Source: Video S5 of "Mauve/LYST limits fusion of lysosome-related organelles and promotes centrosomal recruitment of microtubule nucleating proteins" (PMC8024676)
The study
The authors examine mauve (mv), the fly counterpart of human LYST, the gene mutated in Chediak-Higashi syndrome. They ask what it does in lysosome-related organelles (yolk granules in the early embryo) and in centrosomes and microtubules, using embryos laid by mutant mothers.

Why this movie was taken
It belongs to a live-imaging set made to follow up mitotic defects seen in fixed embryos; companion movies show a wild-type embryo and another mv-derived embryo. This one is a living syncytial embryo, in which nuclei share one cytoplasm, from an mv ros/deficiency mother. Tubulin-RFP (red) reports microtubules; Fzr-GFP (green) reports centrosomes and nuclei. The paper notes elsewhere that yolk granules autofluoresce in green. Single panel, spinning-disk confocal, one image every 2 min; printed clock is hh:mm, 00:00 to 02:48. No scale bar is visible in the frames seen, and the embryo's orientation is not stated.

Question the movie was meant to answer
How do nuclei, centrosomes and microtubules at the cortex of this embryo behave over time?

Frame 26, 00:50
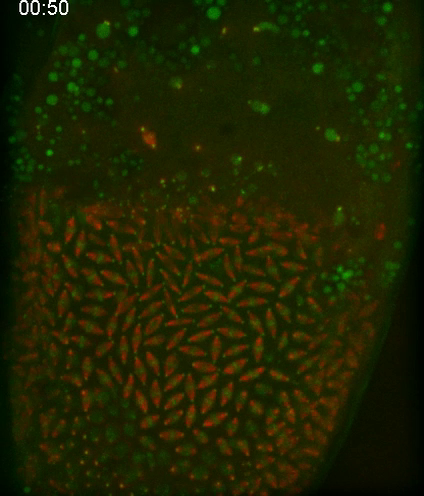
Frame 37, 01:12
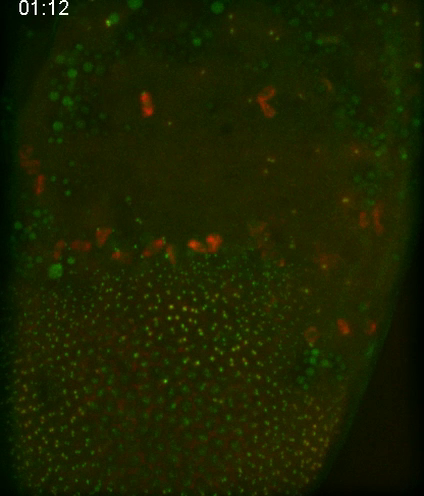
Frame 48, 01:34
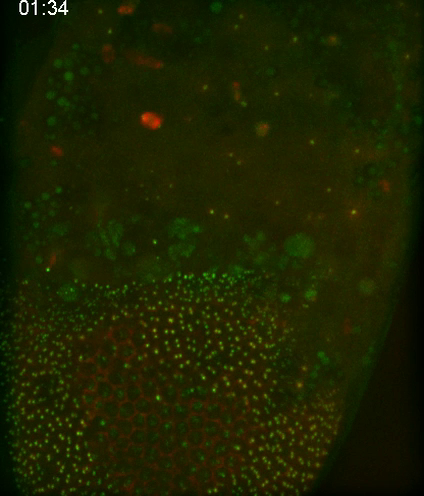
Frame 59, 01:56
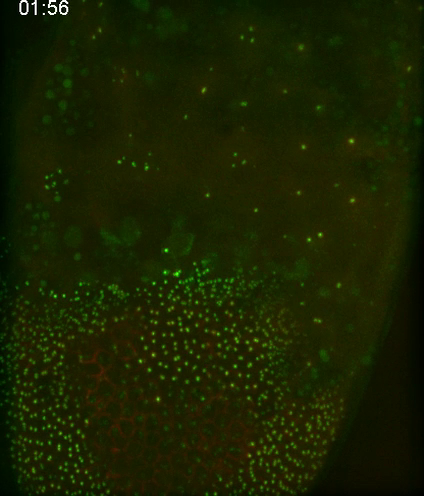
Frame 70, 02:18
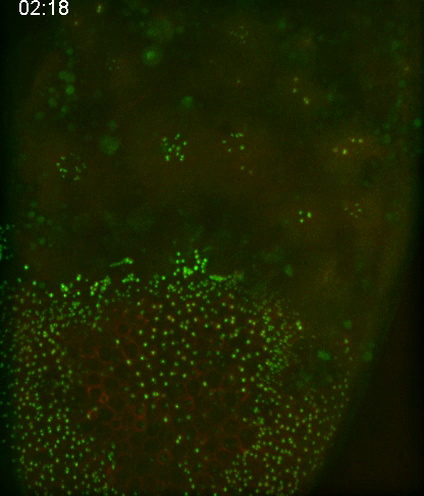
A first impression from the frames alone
Sparse nuclei enter two more mitoses beside an array that has stopped dividing. Seen: the crowded array is in interphase from about 01:00 onward, while large or isolated nuclei in the same cytoplasm fill with tubulin at 01:02-01:12 and again at 01:30-01:44. Known: nucleus-to-cytoplasm ratio, acting partly through Chk1, slows and stops syncytial cycles. Inference: the vacated zone makes a natural low-density region beside a high-density one, so the cycle pause appears to be set locally. Surprisingly, the probably polyploid edge nuclei, touching the array, still cycle.

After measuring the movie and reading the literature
Stranded nuclei keep cycling after crowded neighbours stop
In one mutant fly embryo, a dozen or so nuclei in and around a nearly emptied zone filled with spindle material in two further mitosis-like waves after the crowded sheet of nuclei beside them had stopped dividing.

What cannot be shown here comes first: there is one embryo, no chromosome marker, no Cdk1 or Chk1 readout and no control with a cleared zone. The cause is therefore untested, and "extra" means relative to the neighbouring array.

The timing contrast is real. A surge of cytoplasm and yolk opens a nearly empty zone and crowds the cortical nuclei into an array. The array divides at about 22 and 52 min and then shows no spindle peak to the end, while a tubulin mesh appears. Tubulin in the zone and its rim peaks twice more, at 72-74 and 102-104 min. With small asters removed, up to 15 bodies fill in each wave, 1-3 remain between them, and the array has none in frames 30-62. My earlier counts of 24 and 20 were too high.

Whether each body is a mitosis is less certain. Tracked backward, nuclear green falls as tubulin enters in 10 of 14 bodies in the first wave and 7 of 14 in the second, against 0 of 16 and 1 of 37 array objects. Mixed green objects in the zone also pass at 22 of 82 and 10 of 51, so granules blur this test, and a cruder version failed. The isolated nuclei are clear: one V-shaped spindle gives two nuclei, both of which enter the next wave. That is the only lineage followed through both. One large body contradicts the title, holding a single spindle for about 48 min. Lobed rim nuclei in the second wave fill without clean green loss.

Local nuclear density is a plausible cause: bodies have a median of 9-10 neighbouring puncta against 39-52 in the array, and the array's last mitosis spreads from the empty zone. Against it, some bodies in every frame measured are as crowded as the sparsest array positions, and density is confounded with origin, ploidy and cortical anchoring.

The paper says surfaced yolk nuclei continue their nuclear and centrosomal cycles in this video; Figure 3E ends at 00:28, and Figure 5, named in its legend, does not show it. The contrast with the paused array is not described in the passages read. One stranded lineage appears to come from a cortical rim spindle instead of from yolk.

Shackleton embryos already show an extra division confined to sparse regions. I score this as a new case of a known kind.

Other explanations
(a) The authors' reading, surfaced yolk nuclei in their own endoreduplication and centrosome cycles (about 25% as main account; likely for some bodies). For: body B arrived with yolk, lobed nuclei, many-centrosome clusters. Against: one stranded lineage appears to start from a cortical rim spindle (00:22-00:26, daughter 00:28-00:32, M 00:40-00:46, then two abutting nuclei that merge and enter M), and its spindle yields two nuclei. I traced this origin for 1 lineage only; the origin of the other bodies is untested.
(b) Loss of cortical anchoring or cellularization frees nuclei from the pause, whatever the density (about 20%). Explains the rim; not excluded.
(c) Tubulin entering damaged nuclei without division (under 5% for the isolated nuclei; open for many rim bodies in the second wave, where 7 of 14 bodies fail the green-loss test).
(d) Focus, bleaching or granules (under 2% for the waves). Against: red, transient, array negative in the same frames. Granules do confound the green test.
(e) A general mauve cell-cycle defect: the other mv movie shows no extra round by eye (1 movie, different allele).

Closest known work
Nearest opened: PMC12678481 (passages). Shackleton embryos have uneven density; low-density regions always make a partial extra division, high-density ones do not; credits Hayden et al. 2022 and Edgar 1986. Same: extra division in the sparse part of one syncytium. What is left as new: two later waves instead of one, in a zone emptied acutely by flow, including isolated, merged and rim nuclei, in one embryo. PMC5374399 (opened, passages): mh embryos, threefold density range and fused nuclei, tied to nuclear size. PMC11668308 (opened, searched; no match on yolk nuclei). PMC9259616 (abstract opening only): cricket cycle length varies with local density. PMC8040668, Syed et al. 2021: could not be opened. Riparbelli and Callaini 2003 on yolk nuclei, cited by the source: not opened, so how much of this is known yolk-nucleus behaviour is untested.

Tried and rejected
Absolute cycle number from density and spindle length: inconclusive. Green-puncta density in upper rows: inflated by yolk granules. Untracked green-loss test against random positions: did not support the claim; replaced by tracked test, which supports 10/14 and 7/14 but passes 22/82 and 10/51 mixed zone objects. First body counts of 24 and 20 withdrawn as inflated by asters. Forward tracker jumps after tubulin clears, so only one lineage was linked between waves. Third wave after 02:00: none seen, not excluded at the low late signal. Mesh and bright background spoil the spindle-area detector in mmc6 after 90 min. Searches on yolk nuclei and mitotic waves gave no closer open paper.

